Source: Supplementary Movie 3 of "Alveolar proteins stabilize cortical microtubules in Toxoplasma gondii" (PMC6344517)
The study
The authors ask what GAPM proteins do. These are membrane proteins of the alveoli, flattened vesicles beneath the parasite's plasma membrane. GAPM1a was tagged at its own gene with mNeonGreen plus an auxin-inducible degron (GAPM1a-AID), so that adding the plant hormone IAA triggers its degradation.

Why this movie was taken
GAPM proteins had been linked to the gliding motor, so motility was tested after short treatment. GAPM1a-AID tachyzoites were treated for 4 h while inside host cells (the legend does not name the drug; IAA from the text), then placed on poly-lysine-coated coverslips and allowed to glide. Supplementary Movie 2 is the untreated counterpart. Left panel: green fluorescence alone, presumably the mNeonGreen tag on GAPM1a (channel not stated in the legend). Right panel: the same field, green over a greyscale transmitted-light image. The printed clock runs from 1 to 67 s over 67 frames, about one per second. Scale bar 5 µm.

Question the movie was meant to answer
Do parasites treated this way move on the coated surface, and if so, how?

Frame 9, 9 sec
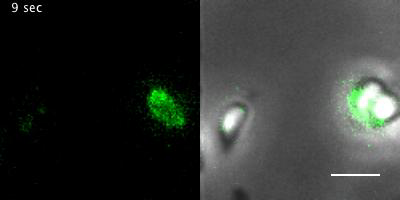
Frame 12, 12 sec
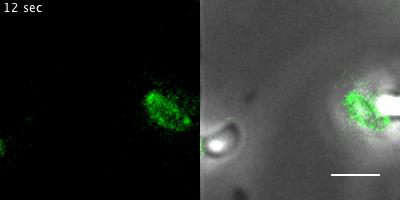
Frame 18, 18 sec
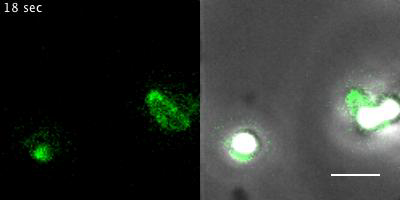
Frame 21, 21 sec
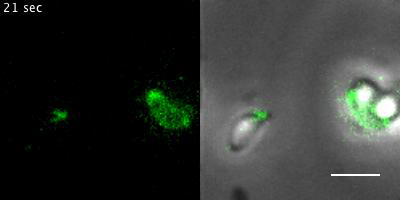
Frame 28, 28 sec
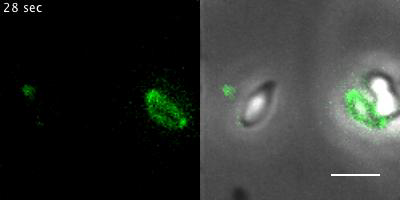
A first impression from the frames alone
Rearing recurs with a nearly clock-like period of about 4-5 s, with what looks like one skipped beat during the pause. Seen: compact, bright, probably upright profiles fall near 4, 8, 13, 18, 23, 27, 31, 35, 40, 44, 49, 58, 62 and 67 s. Intervals are 4-5 s except 49 to about 58 s, which is roughly double and contains the rest on the side. Short runs (10-12, 32-34, 36-39, 59-61, 64-66 s) and nearly stationary pivots (43-48 s) both fit within one interval. Inference: runs and twirls may be variants of one rotary cycle, differing in whether the rear slips or holds, rather than separate behaviours chosen at random. Loss of most detectable GAPM1a would then leave the rhythm intact. The notes list the rearings but do not treat them as periodic. One frame per second makes each time uncertain by about 1 s, and some profiles (3-4, 8, 57-58 s) are ambiguous.

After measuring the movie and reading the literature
Regular rearing fits the known helical gliding cycle
One Toxoplasma parasite that had lost most of its GAPM1a reared off the glass about every 4.5 frames (nominally seconds), which fits the glide, lift and flip cycle already described for helical gliding; a regular period could not be confirmed in the single untreated parasite available.

Two limits come first. The finding rests on one treated parasite, and the only untreated one rears repeatedly without a statistically confirmed period (shuffle p=0.08-0.86). Faster imaging, which would settle aliasing, does not exist here.

In the treated parasite the rearing is real and more regular than chance. Fourteen upright phases give 13 intervals, nine of them 4-5 frames. The ten before the pause are all 3-5 frames and reject random waiting even with a three-frame minimum (p=0.017). With the pause and the last two intervals (3 and 6) included, that strictest test is no longer rejected (p=0.18), and 3 of 12 shorter windows show no significant rhythm. 'Nearly clock-like' therefore describes about 45 frames of one cell, in frame numbers rather than verified seconds.

The skipped beat is a single nine-frame gap in which the cell lies still and slowly leans up. Such a gap would match a multiple of the period about one time in four. Phase-keeping is untested.

Between rearings the cell lies on its side, moves up to about 1-2 micrometres per frame, and turns clockwise on screen in 7 of 7 usable pairs. The green cap, recorded at a different moment, is offset to the matching side in 14 of 19 usable frames and to the other side in 3. This favours a slow turn over a fast spin disguised by sampling, without excluding the spin.

This is what helical gliding is already described as: an arc with a half roll, a lift of the apical end, a flip and another cycle; twirling is clockwise rotation on the posterior end (PMC3906025). That paper also proposes that both may be constrained corkscrews, and a 2024 model assigns both to one actin-flow state (PMC11631758). The reader's suggestion that runs and twirls are variants of one cycle is sensible but not new. Here it gets only weak support: distance travelled does not predict interval length over 13 intervals. That each rearing is the published lift-and-flip is my inference.

Rearing also occurs in the untreated parasite, so it is not produced by GAPM1a loss. Whether its timing survives that loss cannot be said from one cell of each kind.

The source paper scores trails in fixed cells (Fig. 3), shows GAPM1a reduced to polar remnants (Fig. 2) and reduced 3D displacement (Fig. 5), and says 2D movement is largely normal. It reports no period. What remains new is a number, about 4.5 frames, for one cell.

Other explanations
1. Aliasing of much faster rotation: about 7%. For: one frame per nominal second cannot exclude it; frame 28 has a large offset of -103 degrees and 3 of 19 offsets have the opposite sign. Against: lying phases usually last 2-3 frames, the rise at frames 55-58 is gradual, and most offsets are small and agree with the slow turn.
2. An internal clock that runs on through pauses: about 5%. For: 9 is twice 4.5. Against: one pause, 25% chance coincidence; published 3D pauses are 'variable'. Untested.
3. Random rearing with a minimum cycle time of about 3 frames: about 10% as a description of timing. For: p=0.18 with all 13 intervals. Against: p=0.017 for the ten before the pause. It overlaps with the favoured reading, since a fixed minimum is itself a mechanical cycle.
4. A specific effect of GAPM1a loss: about 5%. Against: the untreated parasite also rears repeatedly. For or neutral: the control's period is not significant, so the timing, unlike the rearing, is not shown to be unaffected.
5. Focus drift or display scaling: under 2%. Against: phase background stays at 79-87 in the frames printed and elongated outline disappears as the bright profile appears.

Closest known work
Nearest: PMC3906025 (opened). Same: 2D helical gliding as a repeating arc, lift and flip; clockwise twirling; 3D motion periodic, with cycles that repeat or pause for a variable time; suggests helical gliding and twirling may both be constrained corkscrews. Differs: PHIL1 mutant, 3D measurement, no 2D rearing interval found. What is left as new is only a number: about 4.5 frames in one GAPM1a-depleted cell.
PMC11631758 (opened). Same: one actin-flow state proposed to drive helical, circular and twirling gliding according to the contact side; one cell switches from helical to twirling. Differs: theory and actin imaging; no rearing period in the passages read.
PMC5242020 (opened). Same: helical and circular gliding filmed at 1 frame/s. Differs: motor and actin mutants; trajectory and speed, no period in the passages read.
PMC11934331 (opened): no match for twirl, rotation, helical or period.
The original descriptions of 2D gliding from the 1990s did not come up, so published 2D cycle times remain unchecked.

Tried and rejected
Whole-cell segmentation in Movie 3 failed because of edge shading and halos; local phase brightness replaced it. First segmentation of Movie 2 lost the cell on contact; a fixed box replaced it. In Movie 2, cell length and green intensity gave no stable period (2.4-7.5 frames), while phase saturation and orientation gave 3.3-3.75; tested against shuffles, phase saturation was not significant, so my earlier statement that the control is periodic is withdrawn. The treated cell passes the same test in only 9 of 12 windows of matched length, so the control's failure is weak evidence of absence. Green-cap offsets fail in upright frames and in frame 50. One search returned nothing relevant.

